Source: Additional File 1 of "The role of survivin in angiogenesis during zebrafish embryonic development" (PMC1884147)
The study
The authors inject morpholinos against survivin-1, a member of the inhibitor of apoptosis gene family, into zebrafish embryos at the 1–4 cell stage, and examine blood vessel formation using a transgenic endothelial GFP line, microangiography and live observation of circulation.

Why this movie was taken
It is the wild-type reference, to be compared with a companion movie of survivin morphants. It is a single-panel live view that appears to be transmitted light; no fluorescent marker or colour code is described for it. The vessels considered in the paper include the axial vessels (dorsal aorta and posterior cardinal vein), the inter-segmental vessels and the dorsal longitudinal anastomotic vessels of the trunk. No labels, clock or scale bar are visible in the two frames seen. The embryo's age, orientation, frame interval and magnification are not stated for this movie; most vessel comparisons in the paper are at 48 hours post fertilisation.

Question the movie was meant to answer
Is there blood flow in the field of view of a wild-type embryo, and if so, where and along what paths?

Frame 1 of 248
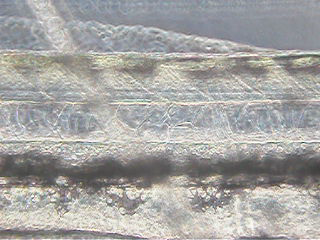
This is the trunk of a living wild-type zebrafish embryo, apparently seen from the side with dorsal up. The notochord is its stiff axial rod: large vacuolated cells press against a surrounding sheath, and here their thin walls cross the space between two sharp sheath boundaries. Above it lie the neural tube and overlapping segmental muscle, whose oblique lines are probably myosepta, and the dorsal fin fold rises beyond the back. Beneath the notochord, a strip of small rounded profiles occupies the expected position of the dorsal aorta and may include blood cells. Dense pigment, probably from melanophores, obscures the tissue just below, where the posterior cardinal vein would be expected; branched melanophores lie further ventrally on granular tissue that may be yolk extension.

In zebrafish of this general stage, the heart drives blood tailward through the aorta, into intersegmental vessels between the somites, along the dorsal anastomotic vessels, and back through the vein. Survivin knockdown tests whether forming this network needs survivin, and this embryo supplies the normal reference. The tissue looks intact and well differentiated, but a single still cannot show flow. Circulation will be established only if cells travel along consistent paths in later frames.

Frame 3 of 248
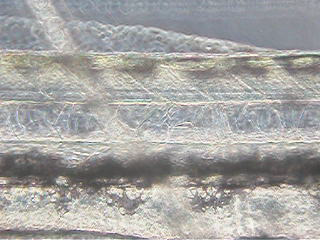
Blood is moving through the dorsal aorta. The rounded profiles packed beneath the notochord lose their outlines within one frame and give way to a smoother band, with faint streaks along the body axis. Fine detail in this strip falls by about half while the muscle above barely changes, so neither loss of focus nor video compression explains it. The simplest reading is that blood cells slow enough to resolve in the first frame then sped up and blurred along their path, as expected when a heartbeat pushes a pulse down the aorta.

Intersegmental vessels probably carry blood too. In several segments, narrow paths running from the aorta toward the back change three to five times as strongly as the muscle between them, as cells passing one after another would do. No single cell can be followed over so few frames, so direction and speed are unknown in both vessel types. With the aortic cells blurred, an oblique line shows at the pigment edge, perhaps a myoseptum at a fixed depth; pigment still hides most of the expected vein.

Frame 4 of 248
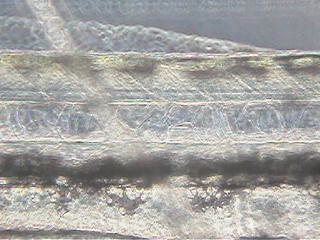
Blood keeps moving fast through the dorsal aorta. The cells beneath the notochord remain blurred into a streaked band and the streaks rearrange, while the notochord sheath, its vacuolated cell walls and the melanophores hold their places. Muscle texture hardly alters, so contents moving past fixed tissue remain the best reading. No cell can be matched between these frames, leaving aortic direction and speed unknown. The intersegmental paths above also keep changing against steady muscle, which fits cells passing through them.

The oblique line noted earlier persists, and a second, roughly parallel line is now clearer about one segment away. Both slant opposite to the myosepta above the notochord, so they are more likely ventral arms of the chevron-shaped myosepta than vessel walls. In zebrafish, the chevrons point headward; here that would put the head toward the tapering end of the fin fold, and aortic blood should run the opposite way.

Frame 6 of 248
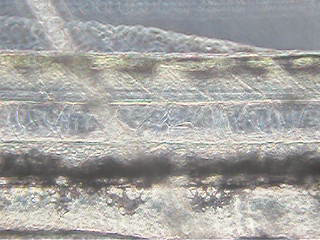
Blood cells in the dorsal aorta are slowing as a heartbeat's pulse fades. The smooth band beneath the notochord first breaks into short streaks along the body axis, then resolves into densely packed, rounded profiles. Between the last two frames the pattern of cells shifts roughly a quarter of a segment away from the end where the fin fold tapers, so blood is probably running tailward, as expected of an aorta if the chevrons have been read correctly. Flow here looks pulsatile: fast while the ventricle ejects, slower as it refills. The profiles in the first frame probably belonged to the end of the previous slow phase, so their return now does not yet mark a full cardiac cycle.

The oblique lines, probably ventral myosepta, are again masked by the grainy texture, as expected if the cells overlie them. Muscle detail stays level, so the change belongs to the aorta. The intersegmental paths stay active, although no cell can yet be followed along one.

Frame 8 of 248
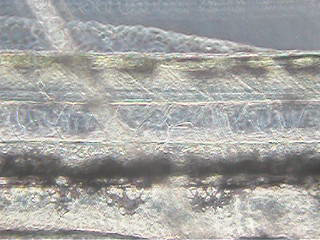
Blood cells in the dorsal aorta keep drifting tailward and slow further. Their packed, rounded profiles stay resolvable beneath the notochord, and the pattern shifts about an eighth of a segment between the first pair of frames and roughly a twentieth between the next. Flow therefore decelerates smoothly between ejections, and no second pulse has yet arrived.

A blood cell can now be followed in an intersegmental vessel. Above the notochord, a small dark-centred oval moves in even steps, about a tenth of a segment's length per frame, away from the aorta and past the dorsal end of the oblique line. Blood here is rising toward the back, which makes this vessel arterial. The oblique line itself stays put and may be a myoseptum or vessel wall that the cells pass. Lines crossing the mid-notochord also change, where the lower part of this vessel, or its partner on the other side of the body, overlies it.

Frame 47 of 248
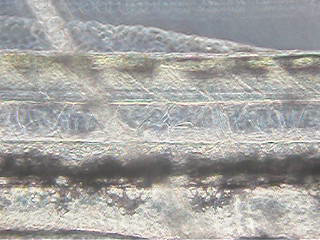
The heart is still driving pulsatile blood flow through the dorsal aorta many beats later, and the pulse has a readable shape. Packed blood cells beneath the notochord smear into streaks within about a frame, stay blurred for about three, then return through coarse grain to rounded profiles that move tailward ever more slowly and nearly halt. That fits rapid acceleration as the ventricle ejects and a slower decline as it refills. The cycle takes about eight frames; without a frame interval this gives no heart rate. Muscle texture hardly changes through it.

The intersegmental vessels carry blood in both directions. Beside the oblique line above the notochord, single cells step dorsally, so that vessel is arterial. In vessels two and three segments nearer the head, cells step ventrally and drain back toward the axis. Along the back, cells creep through the dorsal anastomotic vessel and converge from both sides on the nearer of these two draining vessels. Blood therefore goes up one vessel, along the back and down another. Intersegmental vessels elsewhere likewise sort into arteries and veins as secondary sprouts from the cardinal vein remodel some of them (PMC6737902).

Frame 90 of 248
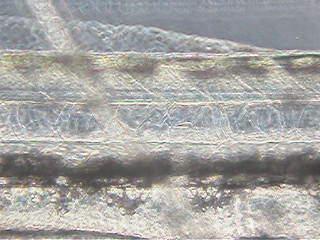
The heart keeps the same rhythm and the trunk is unchanged, so circulation through the dorsal aorta is sustained. Packed blood cells stay resolvable for about four frames, smear into a smooth band within one frame, then show streaks along the body axis. The cycle still lasts about eight frames. Fast onset and slower recovery again suggest ventricular ejection followed by refilling, while notochord, myosepta and melanophores hold their places.

Blood cells continue to rise through the intersegmental artery beside the oblique line: single profiles step dorsally over several frames, and the small oval that shows at the line's dorsal end is one of these cells in passing. Two segments nearer the head, a cell steps the other way during the latest beat, from near the back down to the top of the notochord in three frames. The dorsal anastomotic vessel between them stays active. One vessel in between shows almost no passing cells, so it may be poorly perfused or out of focus. Venous return in the cardinal vein remains mostly hidden by pigment.

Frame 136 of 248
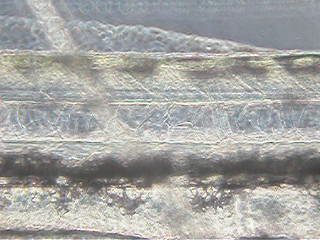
The heart is still driving the same pulsatile flow through the dorsal aorta, and the surrounding trunk tissue has not visibly changed. Over this beat, blood cells beneath the notochord go from a smooth band through coarse grain to rounded profiles that persist for about three frames, then abruptly streak and smooth again. The cycle remains about eight frames, and the slow cells still drift tailward. The probable ventral myoseptum at the pigment edge is clearest while the cells blur, again suggesting that slow cells partly hide it.

The oblique line above the notochord stays fixed, and few cells pass its dorsal end during this beat, although cells stepped dorsally there earlier in the interval. Vessels nearer the head remain busy in this same beat, with a cell stepping ventrally over the notochord in one of them. Red cells therefore reach a given intersegmental vessel intermittently rather than in step with every pulse, and a lull in one vessel does not mean that trunk circulation has faltered.

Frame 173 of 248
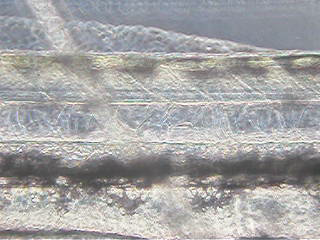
Blood flow through the dorsal aorta continues at the same rhythm, with no visible change in the surrounding trunk since the previous note. In the latest beat, packed blood cells beneath the notochord smear within one frame, stay blurred for about three, then pass through coarse grain back to rounded profiles. The cycle is still about eight frames, so the heart has kept a steady rate. As the cells sharpen, they shift tailward by ever smaller steps until they are nearly still, which fits ventricular ejection followed by slowing between ejections.

Slow cells hide the probable ventral myoseptum at the pigment edge only incompletely. Above the notochord, blood cells again step dorsally through the intersegmental artery beside the oblique line, while two segments nearer the head they step ventrally. The flicker at the line's dorsal end is this traffic passing. Flow along the back also continues, so arterial supply and intersegmental drainage are both sustained. The cardinal vein stays mostly hidden.

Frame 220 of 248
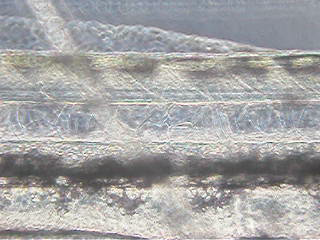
The heart is still driving regular pulses through the dorsal aorta, and the trunk tissue shows no lasting change. In the latest beat, packed blood cells beneath the notochord blur into a smooth band within one frame, remain streaked for about three, then roughen and regain rounded profiles over the next two. The eight-frame cycle persists, with the same abrupt onset and gradual recovery, so heart rate and pulse shape at this site remain steady; the volume pumped was not measured.

The small outline that appears intermittently near the oblique line above the notochord is a blood cell in transit. Around the middle of this interval, two closely spaced cells travel together, stepping dorsally over four successive frames. In vessels two and three segments nearer the head, other cells step ventrally, so neighbouring intersegmental vessels still work as supply and drain. Cells can be followed there mainly while aortic cells are slow, probably because the pulse also drives intersegmental cells too fast to match between frames.

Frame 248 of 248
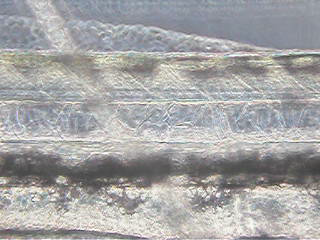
The heart is still driving blood through the dorsal aorta in pulses as the movie ends. Over the last beat, blood cells beneath the notochord go from a streaked, smooth band to coarse grain, stay packed and resolvable for about four frames while their tailward drift fades, then smear again within one frame into streaks along the body axis. That return takes about eight frames, as throughout, while notochord and melanophores stay fixed. Onset remains abrupt and recovery takes about three frames.

In the intersegmental artery beside the oblique line, a cell again steps dorsally during the last beat, and cells in vessels two and three segments nearer the head still step ventrally. The line itself does not move.

This wild-type reference therefore shows sustained, pulsatile, tailward aortic flow, blood rising and draining through intersegmental vessels, and slow flow along the back. Moving contents also show in gaps of the pigment just beneath the aorta, in the place expected for the posterior cardinal vein, but the direction of venous return there is not established.

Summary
The heart drives blood through the dorsal aorta beneath the notochord, and this wild-type trunk sustains that flow from frame 1 to 248. Packed, rounded cells blur into a streaked band within one frame, stay blurred for about three, and become resolvable again over the next few. The cycle recurs every eight frames (7.9 on average) with almost no drift, giving about 31 beats; with no stated frame interval, this cannot become a heart rate. As the cells sharpen they move tailward by about a fifth of a segment per frame, then less, and nearly halt before the next ejection. Muscle detail does not follow this rhythm, so neither compression nor whole-embryo movement explains it.

Blood also fills the smaller vessels throughout. Contents change along several intersegmental paths, one per segment, joining the aortic level to the back. Single cells rise dorsally beside the oblique line (frames 6–9, 38–41 and 187–191) and descend ventrally two segments nearer the head (frames 15–19 and 86–89) and three segments nearer. Along the back, cells creep toward the nearer descending vessel from both sides. One intermediate vessel shows few cells. Notochord, myosepta and melanophores stay in place.

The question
Answered for most of the circuit. Blood flows in this wild-type embryo tailward along the dorsal aorta, up and down intersegmental vessels, and along the dorsal longitudinal anastomotic vessel. Aortic direction rests on repeated shifts of the cell pattern as each pulse fades, and on taking the head to lie where the fin fold tapers. Intersegmental direction rests on single cells followed over four or five frames; peak speeds during ejection remain unknown because cells blur. Contents move beneath the aorta in gaps of the pigment, where the posterior cardinal vein is expected, but their direction is not established.

The companion morphant movie shows movement along two axial bands but no comparable intersegmental paths or dorsal anastomotic flow, matching its description. That contrast supports reduced perfusion of these vessels after survivin knockdown. It compares single embryos under different focus and cannot show whether vessels were missing or merely empty.

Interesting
First, neighbouring intersegmental vessels already work as arteries and veins. In zebrafish these vessels begin as arteries, and some become veins after sprouts from the cardinal vein connect to them (PMC6737902). Confidence in opposite directions is high for the vessels followed; their connections to aorta or vein are inferred. Endothelial GFP with labelled red cells would show both.

Second, aortic cells nearly stop between ejections, and intersegmental cells are trackable mainly in that same slow phase, so the pulse probably reaches the small vessels. Near the head end the final shift is close to zero and could include slight backflow. Confidence in the slowing is high, in backflow low. Faster filming of heart and trunk together would test it.

Third, red cells enter individual intersegmental vessels intermittently: the artery beside the oblique line has a lull near frames 130–136 while others stay busy. Uneven sharing of cells at branch points could explain this. Confidence in the lull is moderate, in its cause low; counting labelled cells at each aortic branch would decide.

